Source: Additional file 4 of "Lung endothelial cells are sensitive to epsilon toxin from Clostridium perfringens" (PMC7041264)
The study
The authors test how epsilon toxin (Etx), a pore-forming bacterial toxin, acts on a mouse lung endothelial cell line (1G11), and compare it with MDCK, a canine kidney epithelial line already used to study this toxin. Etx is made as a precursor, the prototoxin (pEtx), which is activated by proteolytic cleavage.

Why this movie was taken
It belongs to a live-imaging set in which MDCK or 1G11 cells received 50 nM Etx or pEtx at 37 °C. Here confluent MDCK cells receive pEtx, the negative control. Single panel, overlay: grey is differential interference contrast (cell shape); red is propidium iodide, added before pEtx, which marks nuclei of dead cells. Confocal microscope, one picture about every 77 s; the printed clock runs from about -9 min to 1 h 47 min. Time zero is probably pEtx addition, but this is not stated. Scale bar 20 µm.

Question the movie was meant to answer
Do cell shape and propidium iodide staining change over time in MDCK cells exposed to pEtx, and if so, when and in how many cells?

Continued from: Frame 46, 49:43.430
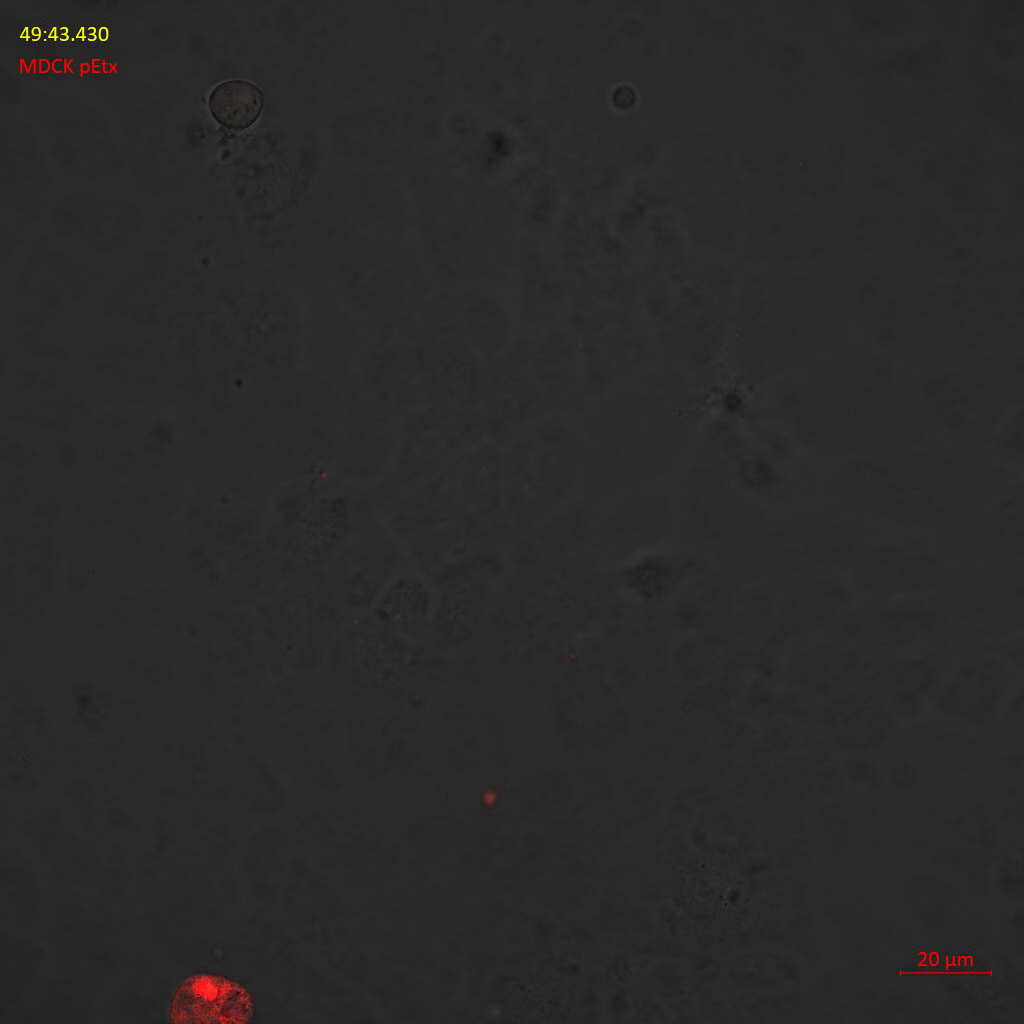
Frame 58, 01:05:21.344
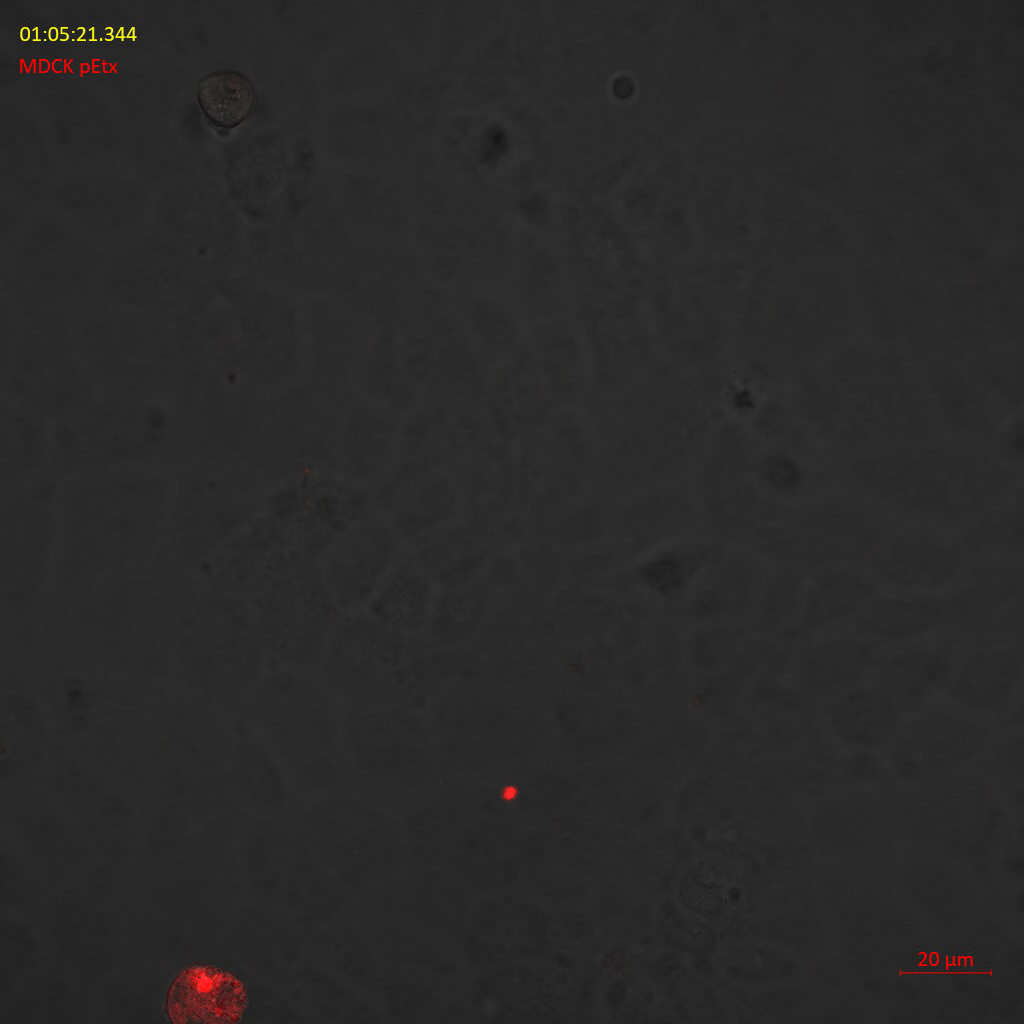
The epithelium remains sealed at 65 minutes: no healthy-sized nucleus within the sheet takes up propidium iodide, and the polygonal cells around the central three-way junction keep their borders without obvious swelling. Prototoxin may be bound to them, but there is still no sign of lytic pores.

The wandering stained fragment moves about 8–21 µm every 2.6 minutes, yet ends only about 4 µm from where it began. That is close to what Brownian motion predicts for a 3 µm particle in warm medium, so strong flow is not needed. Its brightness rises and falls as it probably moves through the focal plane.

The sphere in the upper left widens only slightly, to about 12 µm, with dye still faint and speckled, while its collar of vesicles dwindles to a few beads at its base. That fits an extruded cell losing its last attachment to the sheet. The dark, blebbed core right of centre stays about 4 µm wide and dye-free. Features on the left shift left by about 2 µm while some on the right shift right by 2–5 µm. Stage drift alone cannot do this, so cells or attached debris probably creep slowly.

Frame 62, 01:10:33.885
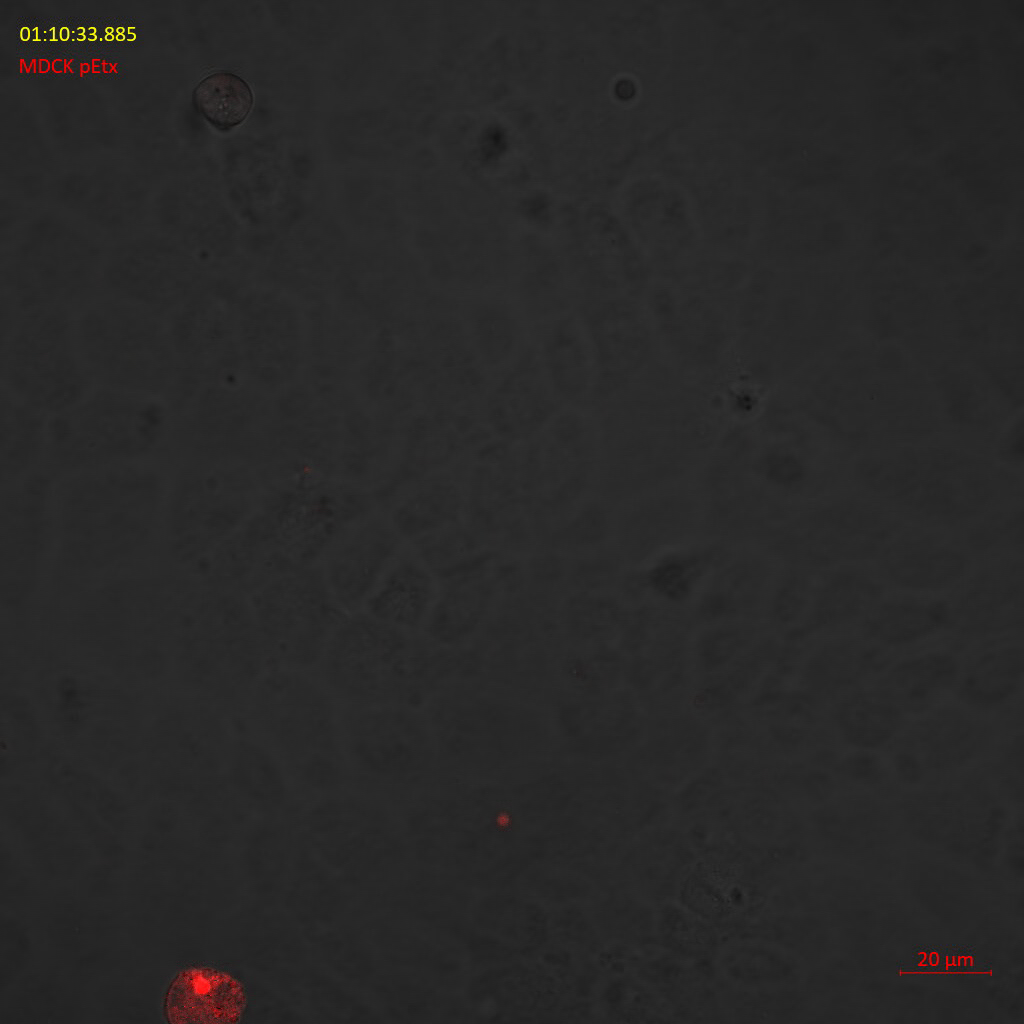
The epithelium is still holding its membranes sealed at 70 minutes: no new nucleus takes up propidium iodide, and no cell visibly swells or blebs. A few polygonal outlines sharpen, near the central junction and in the upper right, while a blurred dark body beside them fades. That mix fits a slight focus change rather than cells reshaping, and the outlines keep about the same size.

The stained fragment now takes steps of only about 3–7 µm every 78 seconds, a little less than free Brownian motion would predict for its size. A dense 3 µm fragment should sink within minutes, so it is probably hovering just above the cells, where drag slows it; its flickering brightness fits small changes in height. Its failure to stick or be taken up fits a quiet apical surface, but one fragment cannot show that.

The dead cell keeps its condensed chromatin core, and the sphere in the upper left stays about 12 µm wide without filling with dye, so neither is progressing as a lysing cell would.

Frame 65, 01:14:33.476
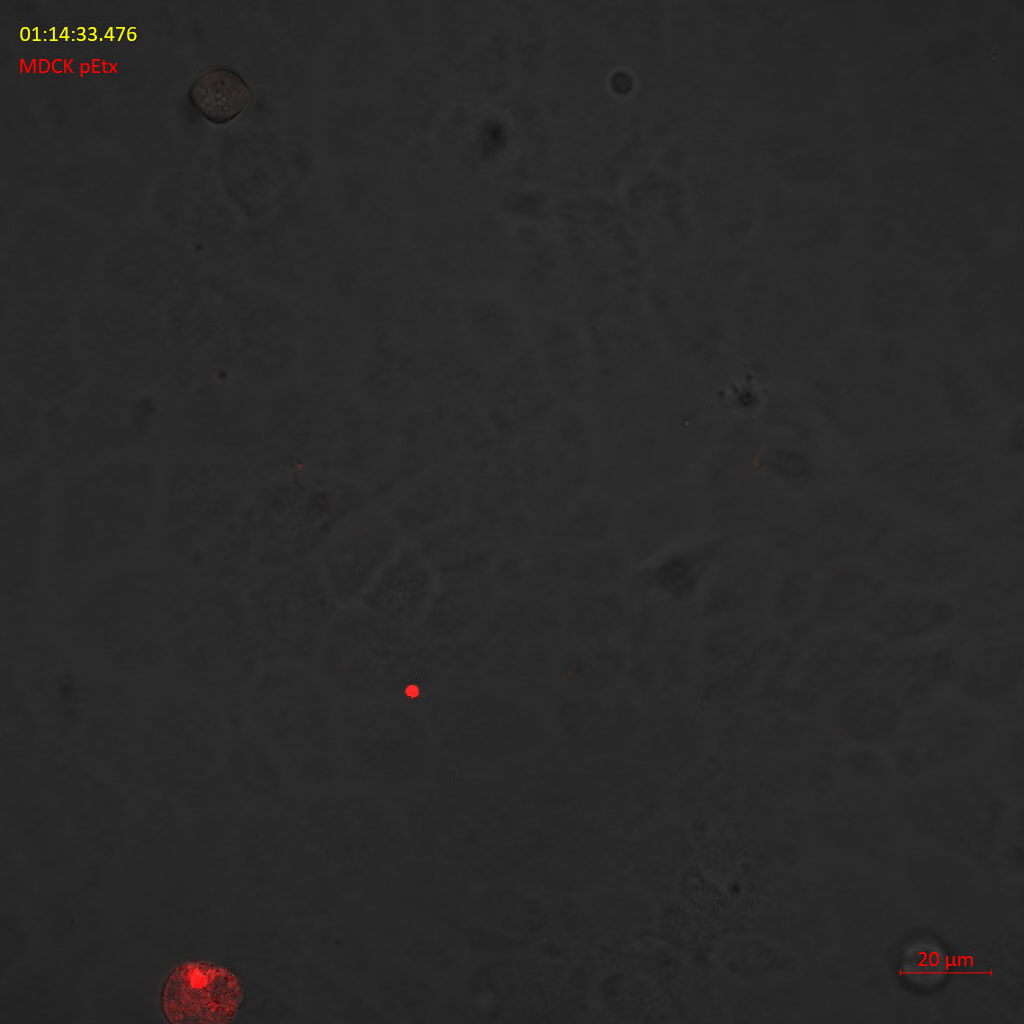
The epithelium remains sealed 74 minutes after time zero: no nucleus in the sheet takes up propidium iodide, and cells around the central junction neither swell nor lose their borders. Any bound prototoxin still shows no sign of forming lytic pores.

The changes are in the fluid above the cells. The stained fragment travels about 34 µm in four minutes, in steps of roughly 9, 9 and 16 µm that all head the same way, up and to the left. Free diffusion would typically carry a 3 µm particle about 14 µm in that time, so slow fluid flow now probably adds to Brownian motion, and the earlier idea that drag holds it near the cells looks weaker. A second, smaller stained body enters from the right and also moves left, as flow would predict.

A round, blurred body about 11 µm wide without bright dye also appears at the lower right; it is probably a loose cell rather than an epithelial cell rounding up. The dead cell and upper-left sphere shift together by only 1–2 µm, consistent with slight stage drift, and neither progresses.

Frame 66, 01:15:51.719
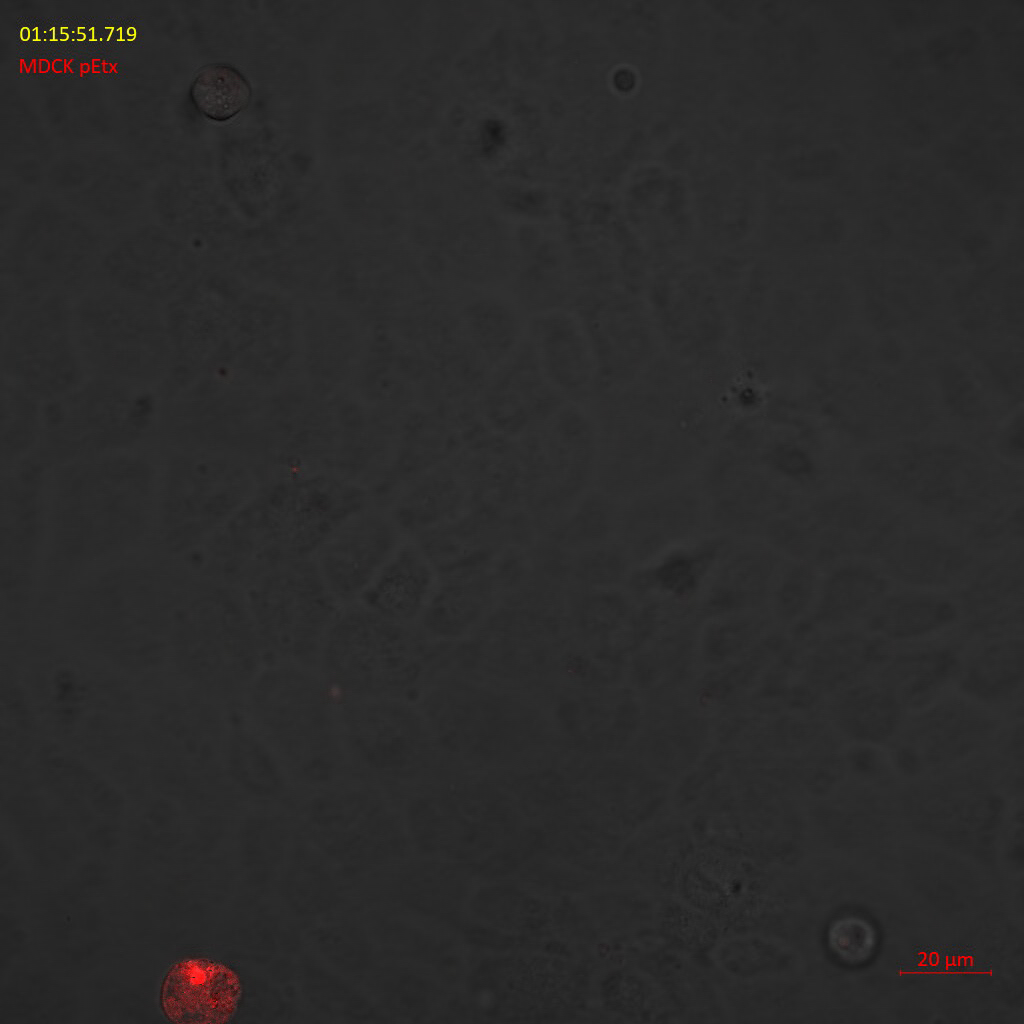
The epithelium keeps its membranes sealed at almost 76 minutes: no nucleus in the sheet takes up propidium iodide, and the polygonal cells near the centre keep their borders and size. Prototoxin exposure therefore still produces no visible sign of lytic pores.

The movement is again in the medium above the cells, and it now points more firmly to flow. The round, loose cell at the lower right travels about 17 µm, leftward and slightly up. A body that large should diffuse only about 4 µm in 78 seconds, so fluid is probably carrying it at roughly 0.2 µm/s. The stained fragment, if the dim body to its left is the same one, moves about 16 µm in nearly the same direction; its fading probably means it left the focal plane rather than lost its nucleic acid.

By contrast, the upper-left sphere, its smaller neighbour and the dead cell shift by only about 1 µm, as slight stage drift would cause. They are therefore probably attached to the sheet, and the sphere still does not fill with dye.

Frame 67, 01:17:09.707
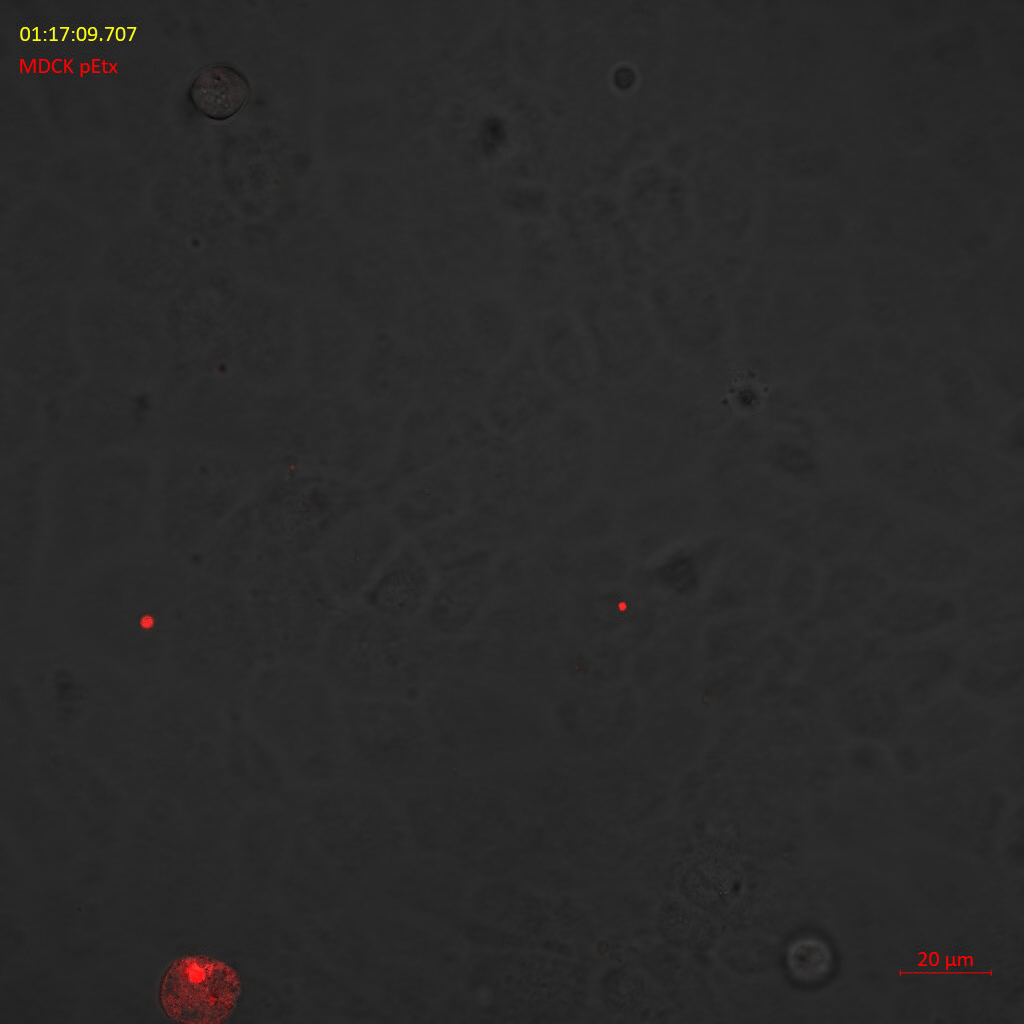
The epithelium stays sealed at 77 minutes: no nucleus in the sheet takes up propidium iodide, and the cells around the central junction keep their borders without swelling. Prototoxin exposure still gives no visible sign of lytic pores.

Two stained bodies, about 3 and 2 µm wide, now shine brightly, one near the left edge and one right of centre. Both are too small for healthy nuclei and no cell changes shape beneath them, so they are probably floating fragments entering the focal plane rather than new deaths. The left one could be the dim fragment seen 78 seconds ago, but that would need a 43 µm jump, so its identity is uncertain.

The loose cell, still out of focus, shows only a trace of dye and travels about 10 µm, again leftward but now slightly downward. That still exceeds expected diffusion, so weak flow remains likely, though less steady than the last note implied. The dead cell and upper-left sphere barely move, fitting attachment.

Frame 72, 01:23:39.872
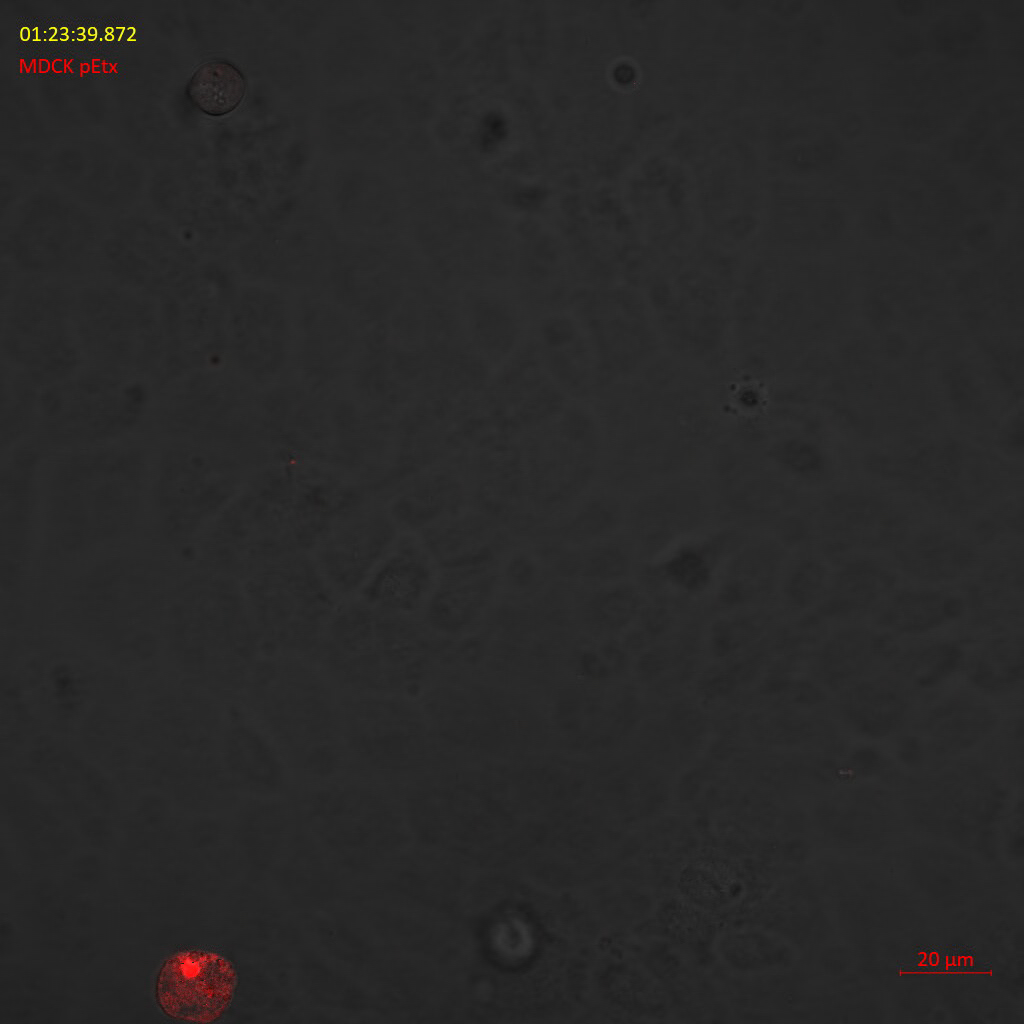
The epithelium stays sealed at almost 84 minutes: no nucleus in the sheet takes up propidium iodide, and the cells around the central junction keep their borders and size. Any bound prototoxin still shows no sign of building lytic pores.

The medium above the cells keeps drifting leftward, but not as one uniform stream. The loose cell, blurred and with no more than a trace of dye, travels about 64 µm in 6.5 minutes, covering 21–26 µm per interval at first and then only 6–10 µm. It may have moved into slower fluid nearer the cells, or the flow weakened. The stained fragment travels about 34 µm left and down before fading near the left edge, twice what Brownian motion predicts. It does not slow in step with the cell, perhaps because it floats at another height. The second stained body vanishes within 78 seconds, confirming that it was not a dying nucleus in the sheet.

The dead cell and upper-left sphere shift together by only about 1 µm, and the sphere still does not fill with dye.

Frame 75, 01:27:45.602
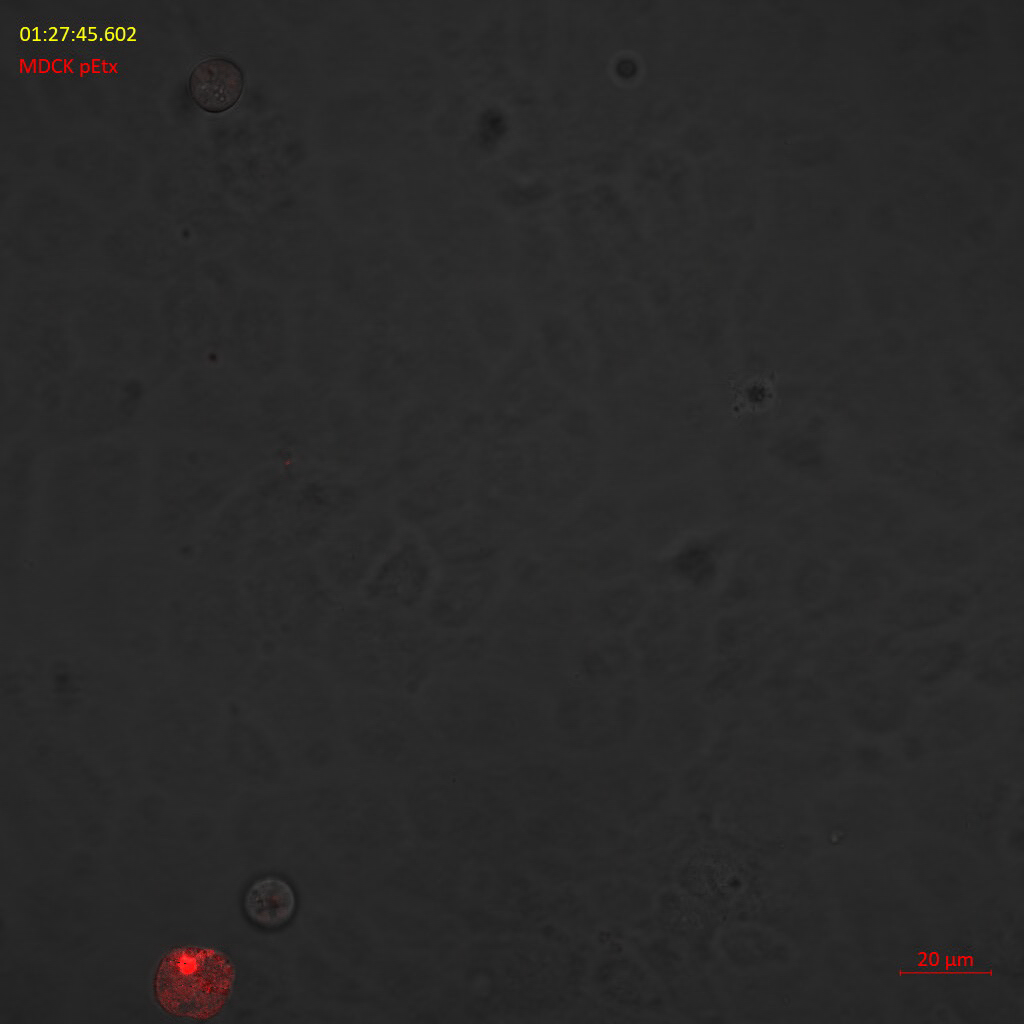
The epithelium stays sealed at almost 88 minutes: no nucleus in the sheet takes up propidium iodide, and the polygonal cells around the central junction keep their borders and size. Prototoxin still gives no visible sign of lytic pores.

The loose cell travels about 52 µm in four minutes, mostly leftward, veering down and then back up. Its steps are a little longer than just before. Its outline sharpens as it goes, so it has probably sunk toward the focal plane, yet it moves faster. Uneven flow therefore explains its earlier slowing better than drag near the cells.

Now in focus, it shows granules and faint, patchy dye, which its blur had mostly hidden. It resembles the upper-left sphere in size, about 11 µm, and in weak dye. Since that sphere grew out of a contracting cell in the sheet, the loose cell may likewise have been shed from an epithelium, but its origin is outside this view. The sphere and the dead cell shift by only about 1 µm, and neither visibly swells or brightens.

